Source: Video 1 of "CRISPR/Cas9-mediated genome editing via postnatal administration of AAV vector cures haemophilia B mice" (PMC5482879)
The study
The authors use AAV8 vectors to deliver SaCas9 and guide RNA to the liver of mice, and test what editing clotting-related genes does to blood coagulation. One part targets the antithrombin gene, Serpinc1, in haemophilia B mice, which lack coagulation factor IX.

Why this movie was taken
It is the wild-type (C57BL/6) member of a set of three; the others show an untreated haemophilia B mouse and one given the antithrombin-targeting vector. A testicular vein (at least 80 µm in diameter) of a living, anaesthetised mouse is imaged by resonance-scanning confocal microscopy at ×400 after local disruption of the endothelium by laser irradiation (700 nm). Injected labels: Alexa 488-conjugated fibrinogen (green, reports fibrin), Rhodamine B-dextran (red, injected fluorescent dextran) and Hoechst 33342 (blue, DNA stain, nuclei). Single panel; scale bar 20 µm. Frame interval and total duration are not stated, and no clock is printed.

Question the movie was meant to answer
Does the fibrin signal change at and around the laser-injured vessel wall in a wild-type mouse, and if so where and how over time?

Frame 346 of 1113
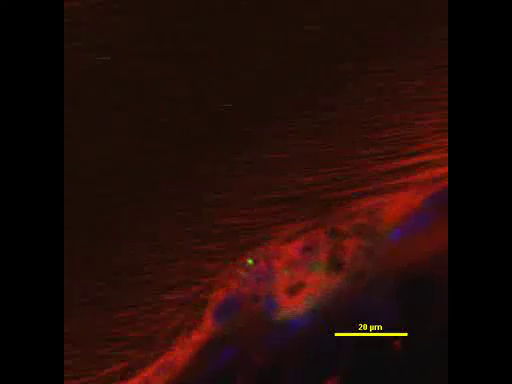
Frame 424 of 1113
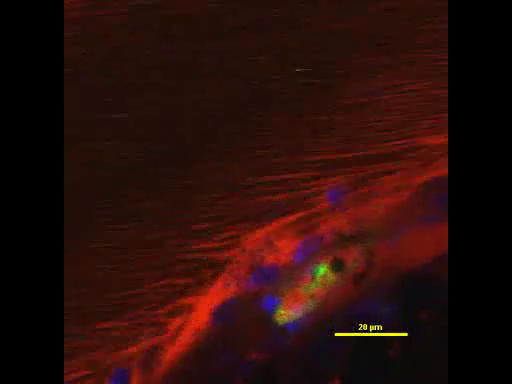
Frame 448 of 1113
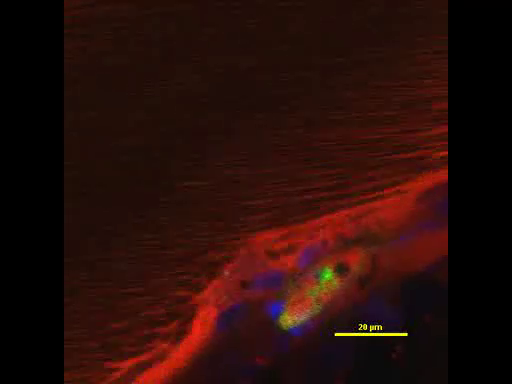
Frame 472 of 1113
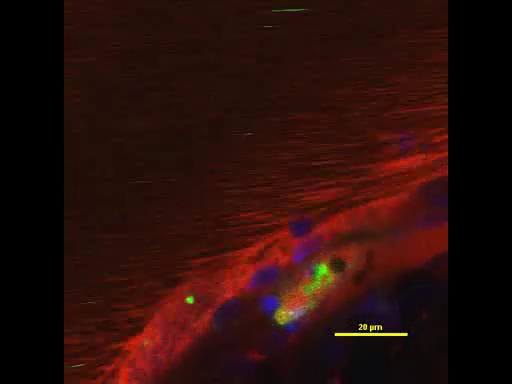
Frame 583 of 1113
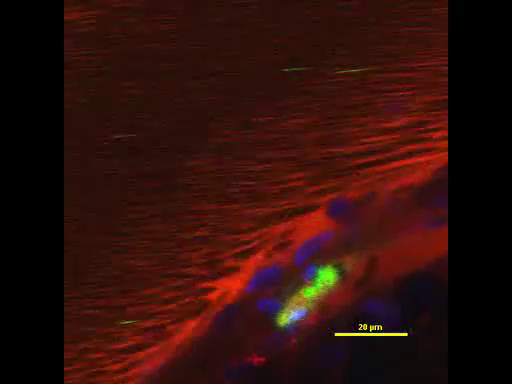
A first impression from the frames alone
Fibrin builds and stays inside the wall pocket, while the luminal face never keeps any. Seen: a faint fixed fibrin(ogen) patch from about frame 317 becomes a band by 424 and a dense, anchored deposit by 724-1111. Every fibrin(ogen) body on the stream side leaves. The growth begins well after the first luminal aggregate has been lost, so lasting fibrin here is not simply the core of that thrombus. Known: flow dilutes thrombin, and in other laser injuries fibrin can form in the vessel wall independently of platelets (PMC10231982). Inference: the effective clot may be a plug within the wall, under surviving or overlying cells. If so, counting luminal thrombus would miss the main wild-type response. Focus changes distort the growth curve but not the location.

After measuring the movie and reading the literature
Lasting fibrin fills the wound's wall-side base
After a laser wound to a vein in one normal mouse, lasting fibrin signal builds up in a sheltered pocket on the wall side of the wound and none stays at the blood-facing surface; a treated haemophilia mouse shows much the same, and an untreated one only a faint version.

When a laser breaks a vein's lining, blood meets tissue that starts clotting. In this wild-type movie, fibrinogen signal has two fates. Bright bodies on the stream side come and go. In a recess on the tissue side, a faint patch becomes a dense, fixed deposit.

What cannot be tested comes first. There is no endothelial, platelet or fibrin-specific label and no z-stack, so whether the recess is truly inside the wall, and whether all the green is fibrin, stays open.

What is seen is clear. Following the stream edge through drift, the longest green run is 538 frames deep in the wound and 30 frames within 3 µm of the edge; 0 of 11 tracked near-surface bodies remain at the end. Pocket green rises from 25-30 to about 160 while the luminal band stays at 18-27. The luminal test is not blind: 185 of 557 sampled frames contain a luminal body. Some linger for tens of seconds if the movie lasts 5 min, so 'never keeps any' should read 'keeps none for long'. Focus shifts near frames 361-421 and at 723 spoil the onset and the curve; growth within a held plane is real but uneven. The earliest green rise parallels dextran and may be plasma filling.

Of two companion movies, one repeats. The antithrombin-edited haemophilia mouse has lasting wall-side fibrin, but beneath and partly inside an aggregate that stays in the lumen. The untreated haemophilia mouse fails the strict test, with only a faint band at wall level that is partly scar glow. There is one vein per genotype, so no claim is made about genotypes.

What does the position mean? In one plane, a nucleus-bearing, dextran-poor band separates deposit from stream, as a plug beneath wall cells would show. But early on the pocket is open to blood, later the separation is weaker, and the edited mouse shows basal fibrin with its thrombus attached. The simpler reading is a fibrin-rich base in a laser crater, sheltered from flow, whose outer layer washes away. Sheltered thrombin as the cause is inferred.

The source paper pictures the location in Fig. 4c and plots fibrin signal in Fig. 4d without discussing where it lies; its supplement adds nothing on this experiment. Because it measured fibrin, it did not miss the response by counting luminal thrombus. The nearest paper already reports lasting fibrin at the injury site and core of laser-injured veins, and vessel-wall fibrin is known in arterioles. The observation is sound; an intramural plug is possible but unproven.

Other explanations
1. Plug within the wall under surviving or re-covering endothelium (about 15-20 %). For: nuclei and low-red band in 391-721. Against: open to blood in the early plane and only weakly separated late. The nuclei could be trapped leukocytes. Needed test (z-stack with membrane label) cannot be run.
2. Focus artefact alone (under 3 %). For: shifts near 361-421 and at 723. Against: rise within a held plane; present in all later planes.
3. Scar autofluorescence (under 3 % in Video 1; likely contributes in Video 2). For: pocket blue rises with green from 35 to 56 in 391-721. Against: blue in the late plane (27-30) equals the early level (25-28) while green is four- to six-fold higher.
4. Plasma trapping alone (under 5 %). For: red and green rise together before frame 345. Against: afterwards red falls or stays while green rises.
5. Lasting luminal fibrin at unimaged depths: cannot be excluded.
The first reader's argument that the deposit is 'not simply the core' because it starts after the first luminal aggregate left is weak: thrombus-like material remains over the pocket to the end.

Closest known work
Nearest: PMC8913794 (opened), laser injury of mouse mesenteric veins. Fibrin lies mainly at the injury site and almost exclusively in the stable core, with dynamic platelets outside; it cites fibrin at the thrombus base as established. Same: vein, laser, lasting basal fibrin. Differs: fibrin antibody, z-stacks, larger thrombi. Left as new: only that a testicular-vein example sits in a crater that, in one plane, has wall-like nuclei over it.
PMC10231993 (opened): laser-injured arterioles; fibrin along the vessel wall even with platelets blocked. Differs: arteriole.
PMC10231982 (opened): commentary on it; the first reader's citation is correct.
PMC8445961 (opened): jugular puncture; fibrin at the base at 1 min and on the exterior at 5 min. Differs: open hole.
PMC3681659 (opened): laser-injured mesenteric veins gain a luminal fibrin cap after several minutes; a contrast to this short movie.
PMC3591806: not available.

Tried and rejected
Focus alone: rejected. Duplicate frames: none. Plasma pooling and autofluorescence as sole causes: rejected for Video 1, though each has some support noted above. Fixed-box luminal test: the tissue drifts, so it was repeated following the stream edge, with the same answer for Video 1; that repeat also downgraded Video 2 from 'weak repeat' to 'fails the strict test'. Timing Video 1 from Fig. 4d: not possible. Strict 'never keeps any': rejected. Nine searches showed no report of intramural fibrin under intact endothelium in testicular vein; they cover open titles and abstracts only.

